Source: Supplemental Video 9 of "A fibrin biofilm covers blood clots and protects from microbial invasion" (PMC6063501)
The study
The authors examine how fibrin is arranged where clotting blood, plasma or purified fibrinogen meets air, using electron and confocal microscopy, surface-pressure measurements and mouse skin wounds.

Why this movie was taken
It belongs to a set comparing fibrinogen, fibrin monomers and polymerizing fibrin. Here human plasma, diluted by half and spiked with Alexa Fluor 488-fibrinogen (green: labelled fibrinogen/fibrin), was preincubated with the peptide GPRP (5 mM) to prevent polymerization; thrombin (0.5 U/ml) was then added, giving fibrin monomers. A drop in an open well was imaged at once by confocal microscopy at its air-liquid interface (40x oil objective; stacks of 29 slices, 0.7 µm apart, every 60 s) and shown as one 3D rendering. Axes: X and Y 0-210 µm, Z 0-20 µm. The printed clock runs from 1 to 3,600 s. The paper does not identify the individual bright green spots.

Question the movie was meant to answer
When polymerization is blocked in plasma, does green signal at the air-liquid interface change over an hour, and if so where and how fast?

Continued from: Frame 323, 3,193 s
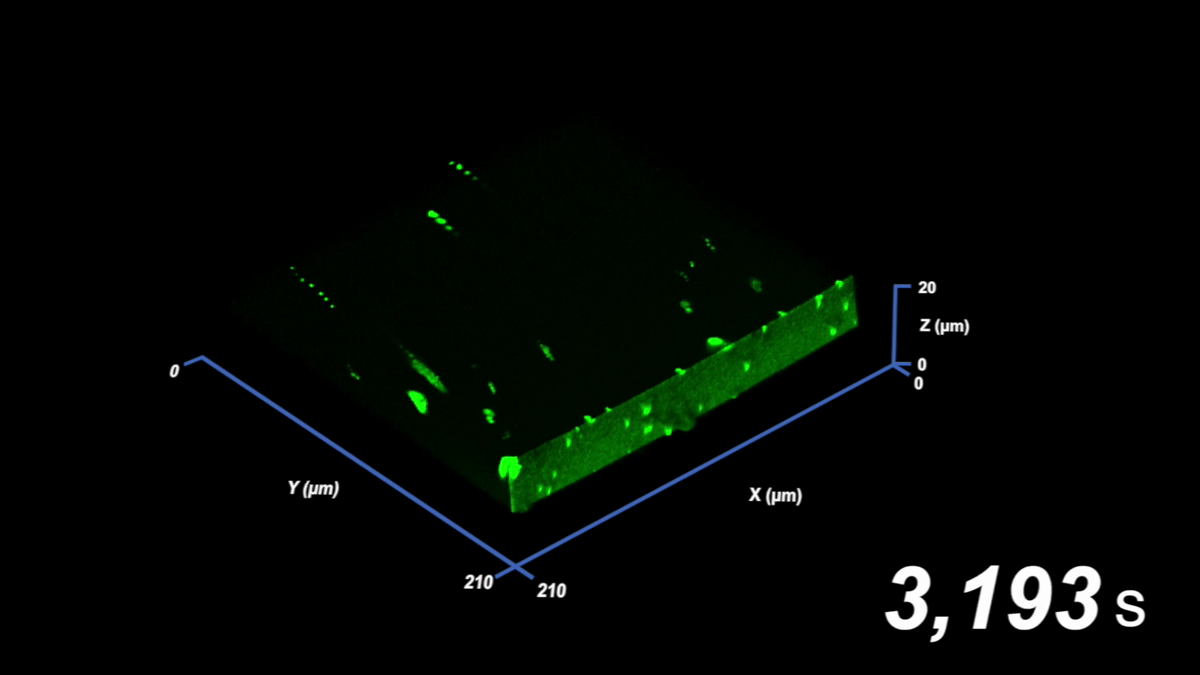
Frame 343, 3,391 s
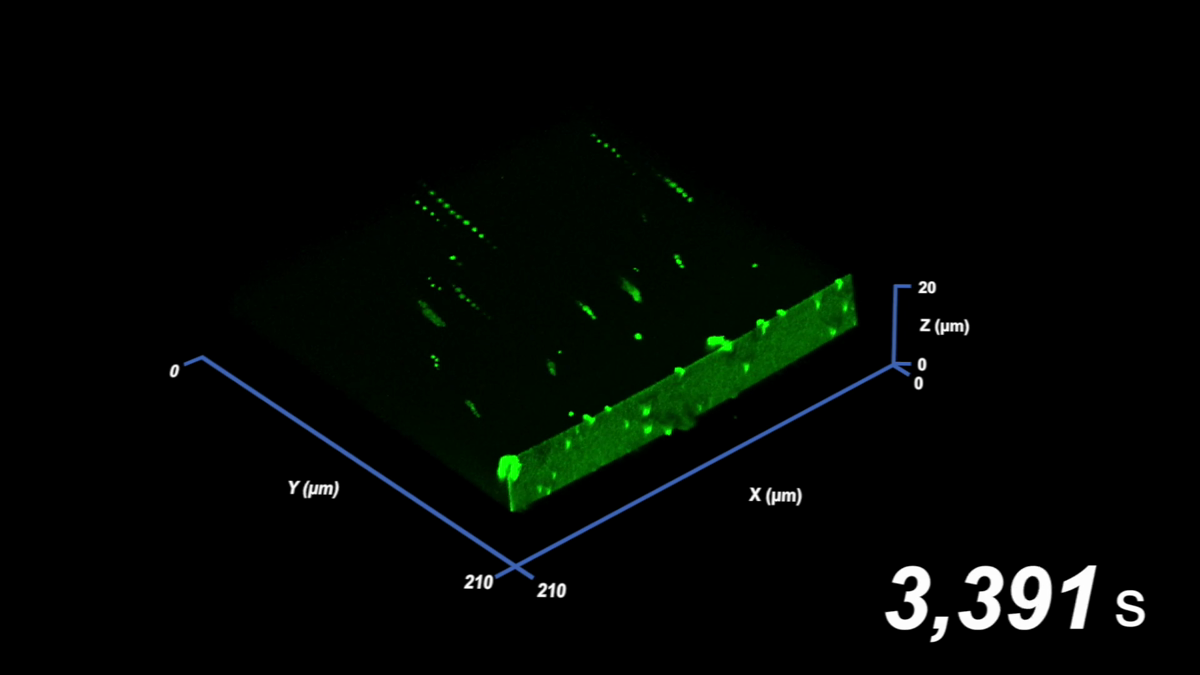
The labelled layer on the high-Y face is approaching a plateau at 56 minutes. It brightens by only about a tenth over two stacks, mostly by filling its upper third, so the face is now nearly even from bottom to top. Available protein or surface may be running out, though the frames cannot say which.

The layer keeps its captured material while the GPRP-blocked plasma beside it still flows without fibres. The retained chain has moved by less than about 1 µm, yet other particles are replaced in both new stacks: a sparse batch, then a richer one whose nearly parallel trails reach roughly 45-50 µm. A chain that almost stops while the current continues favours attachment to the layer over slow liquid alone. Its earlier creep was then probably movement of that support or sample drift.

Particle capture remains patchy. The bright body just inside the face persists and becomes larger and lobed, and a small one farther toward X = 0 enlarges by the second stack, probably by gaining passing aggregates. The corner clump changes outline and gains roughly a quarter in area, more slowly than before.

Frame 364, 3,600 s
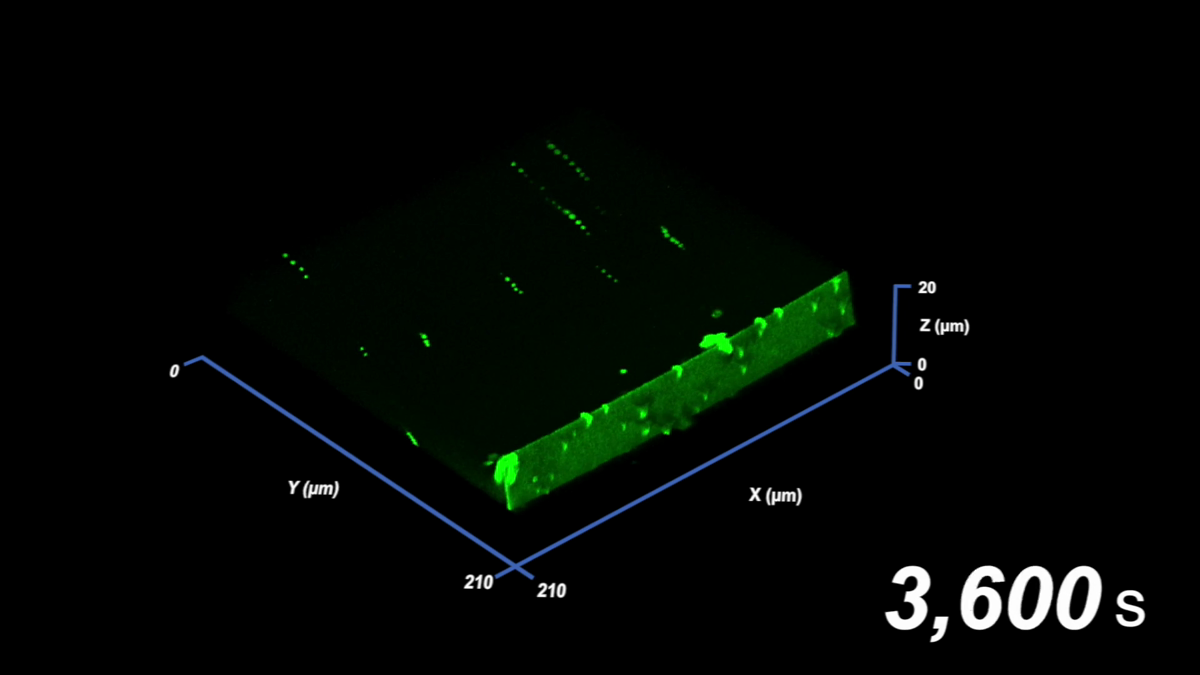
The GPRP-blocked plasma ends the hour still liquid: two sparse stacks of drifting particles give way to a third with nearly parallel dotted trails, and no fibres cross it. The labelled layer on the high-Y face has stopped brightening. Its overall level is flat over the last three stacks, with the lower part slightly dimmer and the upper part slightly brighter. The retained chain keeps its layout, while the lobed body nearly doubles in area and the corner clump gains small neighbours, probably by capturing passing aggregates.

The signal forms a continuous, slightly mottled sheet over the whole face, about eight times as bright as the interior. The adjoining X = 210 side stays nearly dark apart from a thin bright line at the shared corner. Dissolved label should light both sides, so that line is probably the thin sheet seen edge-on.

That face is probably the drop's air-liquid boundary: its dim margin moved outward in the first minutes, as a free surface can, though sample drift could imitate this. Fibrinogen or monomers then adsorbed over tens of minutes without visible fibres, and the sheet can hold particles still. Bleaching could mask late growth; adsorption to a well wall remains possible.

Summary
Thrombin converts fibrinogen to monomers whose exposed knobs normally dock into neighbouring holes and build fibres; GPRP fills those holes. Cleavage itself is not visible here, but the plasma behaves as expected if assembly is blocked. From 1 to 3,600 s, labelled particles drift along roughly parallel paths, are replaced from stack to stack, and meet no visible fibre network. In the companion movie of plasma with thrombin, whose dose may differ, fibres appear at about 25 minutes, so freedom from fibres is most telling in the second half.

The high-Y boundary behaves differently. In the first ten minutes the drop's dim margin and the bodies near it advance together by some 20 µm or more, then slow. Diffuse label is level with the interior at 764 s, lines the lowest slices by 962 s, spans the face's width by 1,795 s, reaches its top by about 3,200 s and levels off at about 3,360 s. Because the interior and the adjoining side stay dark, fibrinogen or monomers have probably gathered in a thin sheet. From about 1,379 s the face retains more particles, some only temporarily, and larger clumps enlarge on it after about 3,000 s.

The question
Yes: with polymerization blocked, labelled signal increases, almost entirely at the high-Y face. Its display brightness is about 1.5 times the interior at 1,180 s, 2.6 times at 1,795 s, 5 times at 2,568 s and 9 times at 3,193 s. Half the final rise is reached near 2,700 s, with the lowest slices leading and the upper third filling last, between about 2,900 and 3,300 s. The interior only doubles from a very low level, and no fibres appear.

The face is very probably the air-liquid interface: in the companion movies the sheet forms on the same side, and in unblocked plasma fibres then grow beside it. Display brightness may not be proportional to protein, and boundary movement, tilt or focus could contribute, especially to the bottom-to-top order. The label cannot separate fibrinogen from monomers.

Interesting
1. Plasma flow weakens toward the labelled face, where bodies stay nearly still, even before the sheet is visible. Surface-active proteins may make the interface rigid, as trace surfactants do at other air-water interfaces (PMC9934013), or a wall may cause drag. The gradient is fairly certain, its cause is not. Tracking inert beads, with evaporation suppressed and at a known wall, would test this.

2. The boundary captures particles selectively and sometimes releases them. An adsorbed protein layer may be adhesive, so clumps grow by collision rather than knob-hole assembly. Retention is clear; the mechanism is a guess. Adding differently labelled fibrinogen aggregates, albumin-coated beads and platelet-derived particles separately would show what sticks.

3. The sheet is continuous but slow. In unblocked plasma the companion sheet is nearly at full brightness by about 1,200 s, and in the companion movie of fibrinogen in plasma the face ends up covered mainly by separate bright bodies, without an even sheet, though display settings may differ. Monomers may therefore adsorb more evenly than fibrinogen, and polymerization may speed the layer. GPRP-amide alone delays but does not wholly abolish fibrin assembly in purified fibrinogen (PMC7186824), so weak residual bonding within the sheet is possible. Omitting thrombin, varying GPRP, adding a knob-B mimic, and measuring surface recovery after photobleaching would separate these.

